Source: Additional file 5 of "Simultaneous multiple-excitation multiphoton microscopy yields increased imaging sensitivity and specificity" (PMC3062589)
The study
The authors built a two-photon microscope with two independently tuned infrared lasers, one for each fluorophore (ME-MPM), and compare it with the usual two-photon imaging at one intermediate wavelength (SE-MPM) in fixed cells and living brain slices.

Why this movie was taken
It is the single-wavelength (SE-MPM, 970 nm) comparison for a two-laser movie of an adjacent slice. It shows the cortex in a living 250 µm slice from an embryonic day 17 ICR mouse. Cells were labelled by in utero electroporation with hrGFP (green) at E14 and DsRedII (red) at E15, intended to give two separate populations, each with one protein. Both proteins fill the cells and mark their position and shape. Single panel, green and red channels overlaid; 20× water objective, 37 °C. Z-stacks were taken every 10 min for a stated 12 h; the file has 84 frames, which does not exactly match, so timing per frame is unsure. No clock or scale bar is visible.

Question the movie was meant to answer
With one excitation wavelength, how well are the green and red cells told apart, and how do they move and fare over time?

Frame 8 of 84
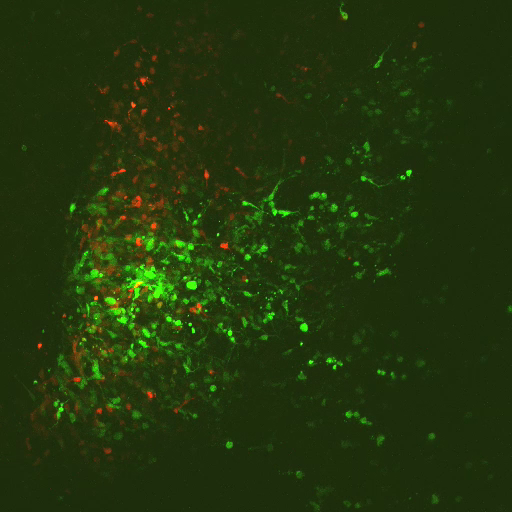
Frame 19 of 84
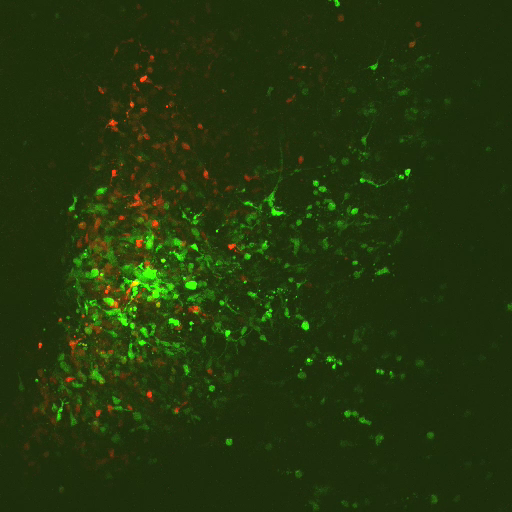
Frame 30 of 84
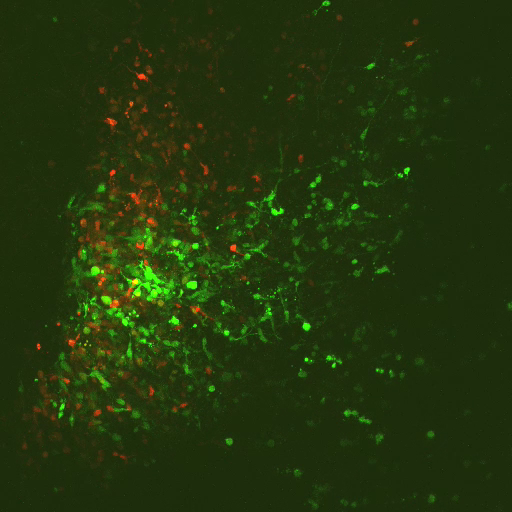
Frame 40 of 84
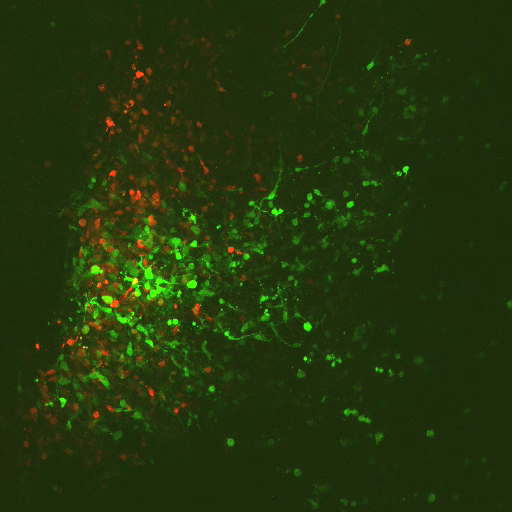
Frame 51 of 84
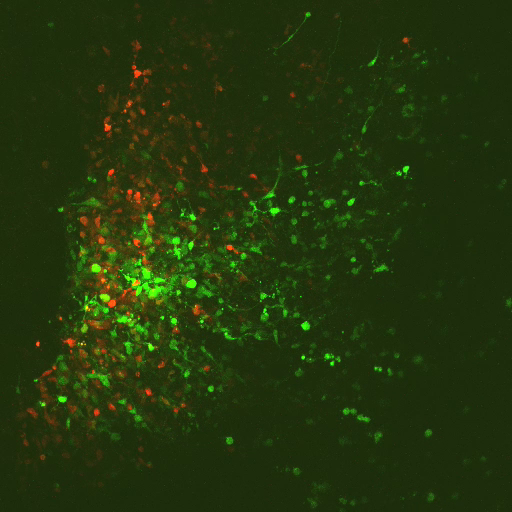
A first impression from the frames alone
A mixed cell gains DsRedII relative to steady hrGFP over about 11 h. Seen: one round cell's DsRedII-to-hrGFP ratio rises from about 0.3 to 0.8 with steady hrGFP, while hrGFP cells outside the band stay near 0.2. Bleed-through of a fixed fraction cannot do this. Inference: a progenitor or its daughter received both plasmids a day apart, and the later, slowly maturing DsRedII is still accumulating. If so, some mixed cells are real double-labelled cells and not an error of single-wavelength imaging. Depth overlap, injury fluorescence or photochemical change could mimic it.

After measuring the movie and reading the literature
One "bleed-through" yellow cell looks truly double-labelled
In this mouse brain slice one clean cell out of three candidates appears to carry both the green and the red label and grows slightly yellower, while the larger colour changes first reported occur beside red cells and may be overlap.

The deciding tests are missing: the file has no single optical planes, no hrGFP-only slice, and no two-laser view of these cells. What follows rests on projections.

The first reader saw a green cell turn yellow and argued that fixed bleed-through cannot do this. The logic is sound, but the example is weak. The file is also out of order: its first seven frames copy its last seven, so the time course is frames 8 to 84.

I followed three candidates. Two fit the reader's numbers. A goes from a red-to-green ratio of 0.26 to 0.74 with flat green, unevenly, with a red cell overlapping it early. B creeps to 0.36, then jumps as it deforms and meets red cells. Neither shows red that fits its outline better than chance allows: A's match occurs at 79 of 2,982 random positions and B has none.

Only one of three, C, is clean. It stands alone, is unclipped, and its red fits its green outline at zero offset, a match reached at 10 of 2,979 random positions. Its ratio rises modestly, from 0.53 to 0.67, because green rises too. C was picked by eye, and with 16 comparable cells in the band chance could give one such match about 5% of the time.

Controls rule out several explanations. None of 48 green cells right of the band gained 0.2, and none of 39 measured with ring correction changed, including five that brightened. For C, red rises 0.83 per unit of green, against about 0.20 in green-only cells, so simple bleed fails. But band cells as a group do not yellow: 6 of 23 rise and 5 fall. Total red grows 18% with green flat, while the adjacent two-laser slice shows no growth.

The paper reads yellow as bleed-through, because two electroporations mark separate cells. Figure 4c appears to point at A and B. It cites confocal checks on other samples. Later work reports that electroporations 12 h apart double-label neurons and advises 48 h (PMC8790278); a one-day gap lies between. So an occasional double-labelled cell is expected. This does not touch the cultured-cell result that bleed is higher at 970 nm.

I put true dual content with rising red in at least one cell at 0.5, and the shared lineage at 0.3. That the red is DsRedII, and why it rises, is untested. Depth overlap is the main rival, at 0.35. The value is a caution about one control assumption, resting on one cell.

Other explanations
1) Depth overlap with red cells or haze: 0.35 as the whole story, and it clearly contributes. For: ring red rises around A, B and C; A and B touch red cells; 5 of 23 band cells fall while 6 rise; A's match is not distinctive (79/2,982). Against: C isolated, match 10/2,979. 
2) Phagocytes or dying cells with acquired red material or autofluorescence: 0.1. For: round, process-poor cells, B deforms at contact. Against: C is smooth and keeps its outline. Untested (no marker). 
3) hrGFP converting to red: 0.03. For: known in other GFPs. Against: 0 of 48 green cells outside the band rose; green does not fall. 
4) Plain bleed-through (the authors' reading): 0.02 for C. For: more bleed at 970 nm in Figure 2d. Against: slope 0.83 vs ratio 0.20. For B, clipped green could hide a bleed rise. 
5) Display rescaling or duplicated frames: excluded for f8-84 (background constant; order).

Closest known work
Nearest: PMC8790278 (passages opened), dual in utero electroporation of GFP then tdTomato; 12 h apart gives co-localisation in the same neurons, 48 h is advised. Same: double label from two successive electroporations. Differs: 12 h not about 24 h, still images, no time course. Left as new here: a single live cell whose red rises, which is only a small addition. 
PMC4575167 (passages opened): GCaMP green-to-red conversion by blue-green light; rival mechanism, different protein and light. 
PMC7405548 (abstract only): EGFP photoconversion; same rival. 
PMC6325556 (abstract only): microglia respond to plasmid DNA in electroporated brain; relevant to the phagocyte rival. 
Slow DsRed maturation is established knowledge; I opened no paper on it.

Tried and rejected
First tracker failed and was fixed; first whole-field script gave no output and was rerun. The automatic list of risers was rejected as a count of mixed cells: (340,66) is a red cell, (313,197) is met by a red cell, (245,107), (224,100), (375,80) and (248,84) are dim or overlapped. Zero-offset test: A reaches the top 3% of nearby offsets only at f69-84, B never; random-position null supports C, not A. Ring-corrected ratios show no net rise in the band (6 up, 5 down of 23). Ring-corrected slopes for A (-0.13) and B (0.15) are uninformative because green is near its ceiling. Detector gain drift, general photoconversion and global focus change were not supported by green-only cells and total green. C was not an independent discovery: it was chosen by eye, then tested.

